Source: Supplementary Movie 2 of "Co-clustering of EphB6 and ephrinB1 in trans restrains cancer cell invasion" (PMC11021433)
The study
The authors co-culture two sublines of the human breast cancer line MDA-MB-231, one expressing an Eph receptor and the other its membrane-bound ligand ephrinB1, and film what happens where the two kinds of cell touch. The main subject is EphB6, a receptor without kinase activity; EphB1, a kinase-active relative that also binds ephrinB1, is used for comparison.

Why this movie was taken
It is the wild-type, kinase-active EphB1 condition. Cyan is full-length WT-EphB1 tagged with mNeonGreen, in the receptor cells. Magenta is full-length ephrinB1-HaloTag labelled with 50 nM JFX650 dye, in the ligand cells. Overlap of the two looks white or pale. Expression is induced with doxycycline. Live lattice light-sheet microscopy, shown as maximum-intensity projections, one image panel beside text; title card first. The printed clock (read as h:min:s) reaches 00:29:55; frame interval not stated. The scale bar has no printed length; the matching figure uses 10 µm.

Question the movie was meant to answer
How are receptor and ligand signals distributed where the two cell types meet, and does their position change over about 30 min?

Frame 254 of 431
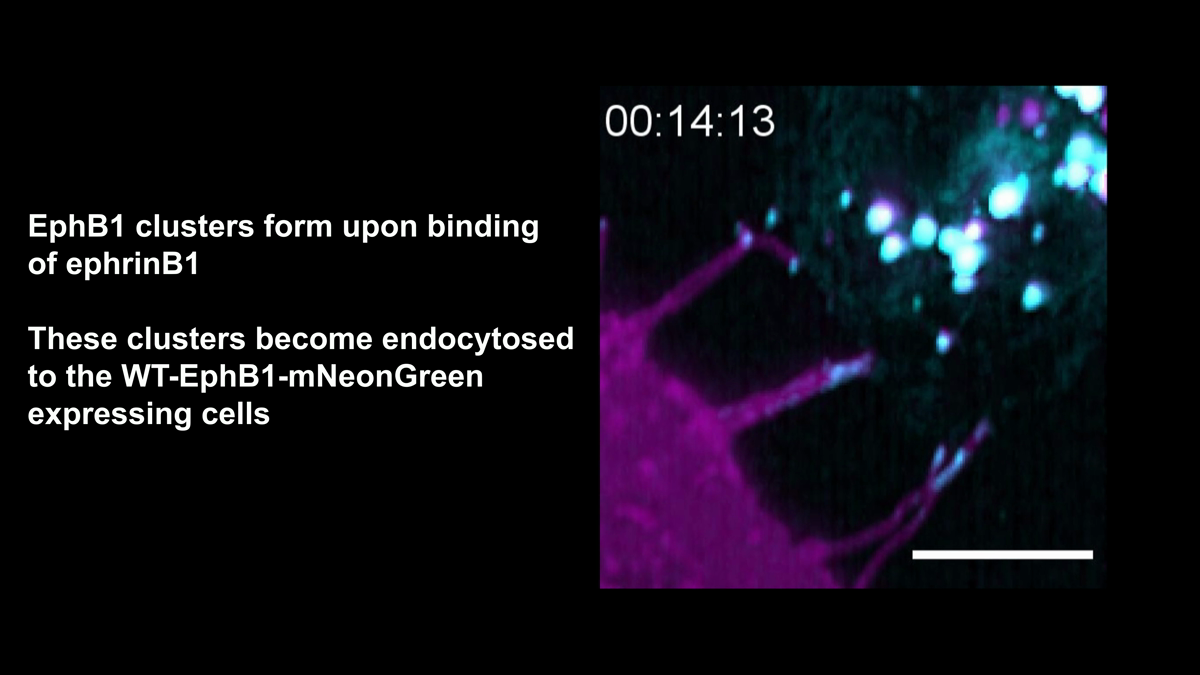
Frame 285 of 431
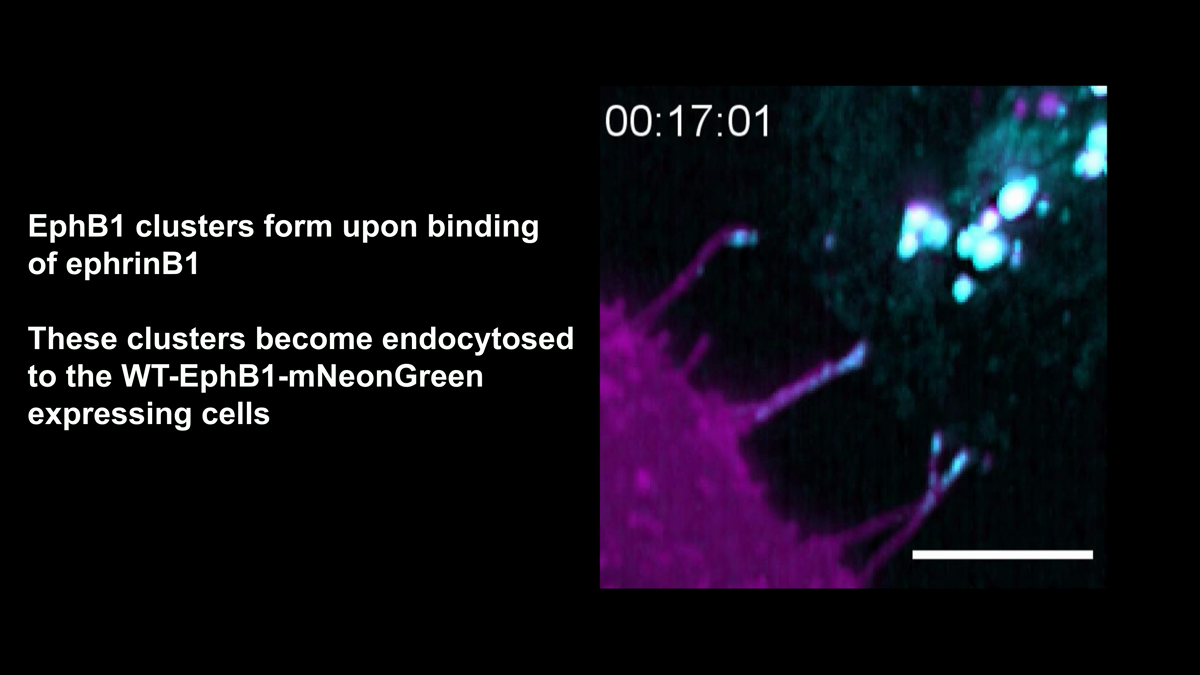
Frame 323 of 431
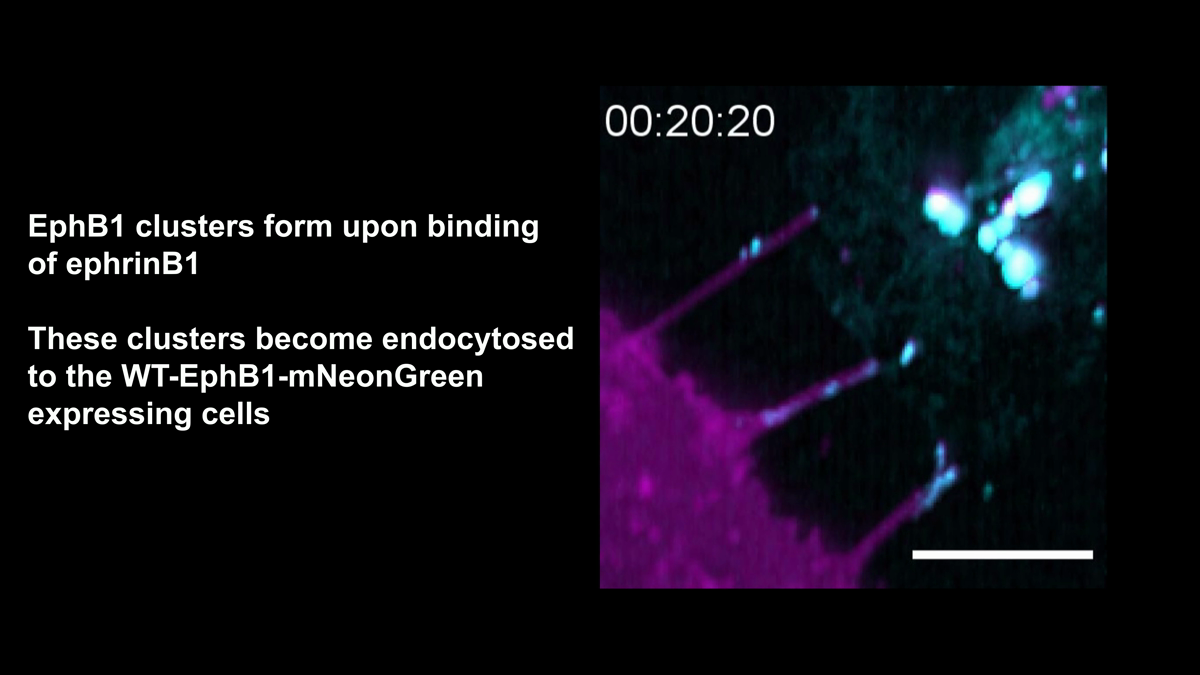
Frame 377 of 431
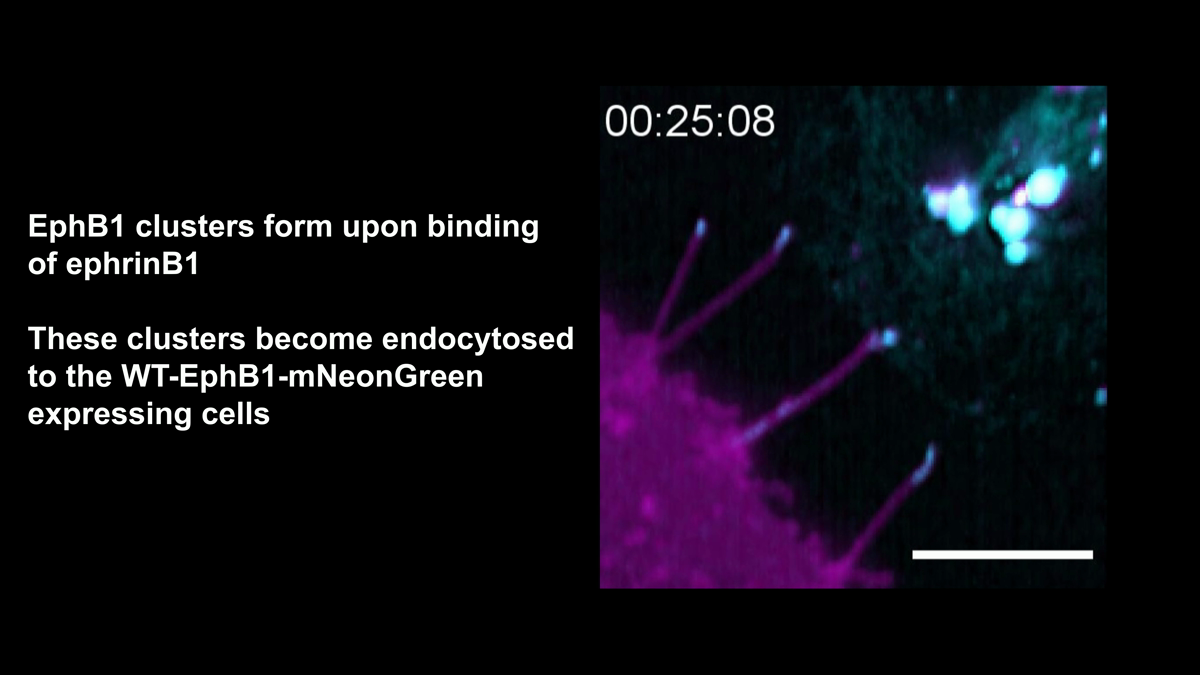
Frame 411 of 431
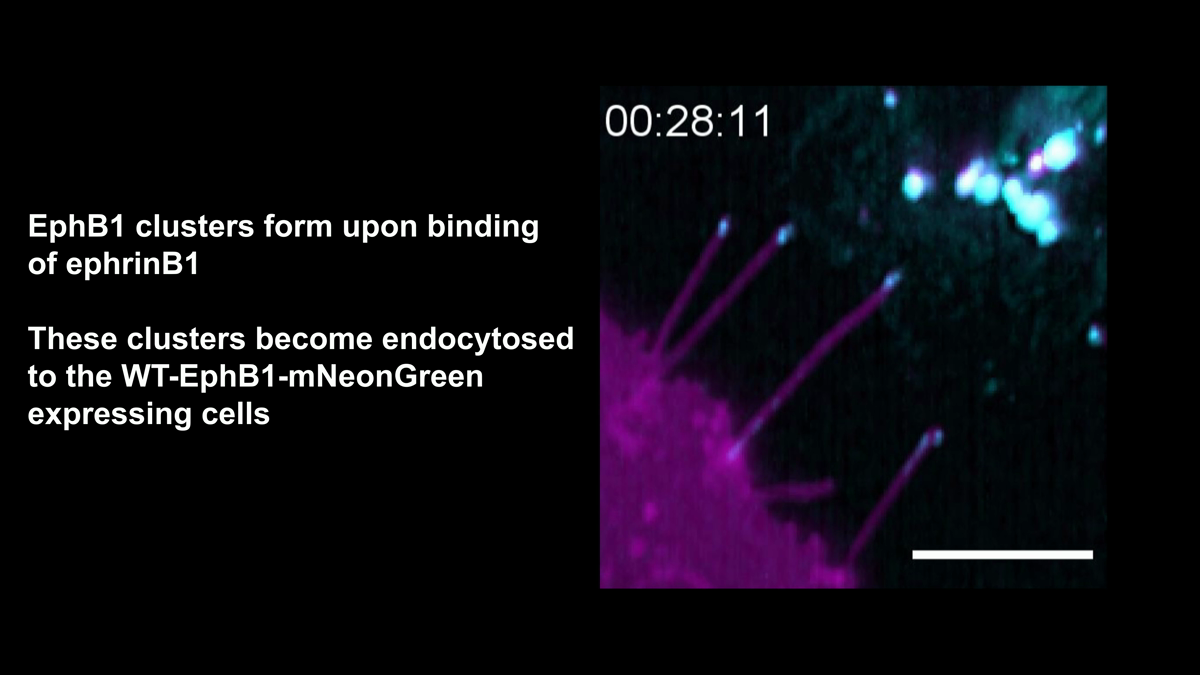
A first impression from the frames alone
EphB1 spreads back along a ligand-cell protrusion, then partitions to its tip and base; the basal part stays with the ligand cell. Seen: joint EphB1-ephrinB1 signal sits mainly in the outer part of the central bundle early on. It extends along much of the narrowed shaft at about 14-21 min (frames 259-332). By frames 357-381 most of the shaft is cleared, leaving a bright tip and a small joint spot at the base, still there at 29:55, about 10 µm from the receptor cell's nearest contact (10 µm bar assumed). Established: Eph-ephrin transfer can be bidirectional. Inference: tip-ward material may go to the receptor cell while basal material is carried rearward by ligand-cell actin flow, so one filopodium would sort complexes to both cells. The background describes uptake into the receptor cell only. A thin receptor-cell fibre along the shaft could look the same.

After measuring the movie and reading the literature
EphB1 left at both ends of one protrusion
On one thin finger put out by a ligand cell, receptor EphB1 from the neighbouring cell first coats much of the shaft, then clears from the middle and is left at the tip and as a smaller spot at the finger's root, but whether that root spot enters the ligand cell is not shown.

One protrusion in one movie carries this finding. Of four EphB1-tipped protrusions at the end of Movie 2, only the central one has a basal spot.

The test that matters most cannot be run here: a receptor-membrane marker, or later frames, to tell whether the basal spot leaves the receptor cell and enters the ligand cell. A measurement that came out against entry being common is that the ligand-cell body in Movie 2 has 0-1 EphB1 puncta, while the same detector finds 7-17 in the kinase-dead movie.

What is seen: EphB1 covers most of the short central bundle at the start, becomes strongest in its outer part, and returns near the base at 14-19 min. An ephrinB1 ridge moves base-ward then at 0.8-0.9 µm/min, but the matching EphB1 traces failed, running tip-ward or stationary beside the bright tip. The bundle narrows at the same time, so retraction of a shorter finger may account for this stage.

From 20 to 25 min the middle clears. One piece runs tip-ward at 2-2.6 µm/min and another base-ward at 1-1.3 µm/min. They start 0.9 µm apart in the fits and ephrinB1 shows no matching base-ward line, so I do not claim that one patch divides. By 26-29 min the shaft is nearly bare between the tip and a basal spot about 13.6 µm away. The spot is real green signal, not bleed-through. It ends 1 µm inside the cell outline in projection, though motion of the edge was not separated. Its share is about 15% of the earlier shaft signal.

Kinase-dead EphB1 shows a two-ended pattern on one protrusion, with a thread between the ends, but the ends later rejoin. EphB6 forms lasting sleeves with end clusters, which the authors read as engulfment. The likeliest reading, untested, is that EphB1 makes a short-lived coat of the same kind that breaks as the finger lengthens. Filopodium retraction, actin flow, and an intact faint fibre remain; late-gap green is slightly above its surroundings (7.7 against 6.3), as the fibre would predict.

The first reader's observation holds with two corrections: early signal is not confined to the outer part, and the final separation is 13-14 µm. Sorting to both cells cannot be decided. Fig. 2a stops at 5:19 and the text places EphB1 clusters at tips. The nearest result is the paper's own EphB6 sleeves; what is left as new is one transient case with kinase-active EphB1.

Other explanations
(a) Retraction or zipping of a shorter filopodium in the bundle, carrying EphB1 back (about 20%). For: the only base-ward ridge measured at 14-17 min is in ephrinB1 and coincides with bundle narrowing. Against: does not explain the separation at 23.4 min on what looks like one shaft.
(b) Torn-off receptor patches carried back by ligand-cell actin flow (about 15%). For: base-ward speeds of 0.8-1.3 µm/min reach the low end of the 1-5 µm/min quoted for actin retrograde flow in PMC2518865. Against: the fastest piece goes tip-ward; a patch stays near 2 µm for several minutes (about 17-22 min); the final basal drift is slower (0.33-0.4 µm/min).
(c) An intact thin receptor-cell fibre to the base, the spot being its end cluster (about 13%). For: late-gap green is 7.7 on the shaft against 6.3 beside it (frame SD 0.67 and 0.43), a small excess in the direction this rival predicts; receptor lamella itself is only 13-16; Movie 3 has a plain thread. Against: the excess is a few percent of the spot.
(d) Bleed-through, bleaching or saturation (about 2%): checks speak against.

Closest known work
Nearest: PMC11021433 (source, opened): EphB6:ephrinB1 sleeves, end clusters and lateral movement along tubes, same cell line and ligand. Left as new: a transient shaft coat, mid-shaft clearing and a basal remnant with kinase-active EphB1, on one protrusion.
PMC6781437 (passages opened): EphB2/ephrinB1 trogocytosis into both cells, with live imaging. Same: transfer in both directions. Differs: receptor; the passages read show no redistribution along one filopodium.
PMC2518865 (passages opened): virus particles carried rearward along filopodia with actin flow. Same kind of motion, different cargo.
PMC5836524 (passages opened): EphB2/ephrinB1 trans-endocytosis and repulsion; no filopodial transport in the passages read.
PMC5589415: search listing only.

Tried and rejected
Bleed-through, bleaching, saturation as causes of the basal spot: rejected. Automatic EphB1 base-ward tracing at 14-17.5 min: came out against (tip-ward or stationary, beside the tip band). Trace of a tip-ward branch at 20-21.3 min: came out against (-0.23 µm/min, r -0.69), so no motion is claimed there. Puncta in the ligand-cell body: 0-1 in Movie 2 (48-69 µm²; the one at frame 429 is probably the basal spot) against 7-17 in Movie 3 (129-167 µm²). The detector works, so this speaks against frequent earlier uptake of wild-type EphB1 by the ligand cell in the area seen.

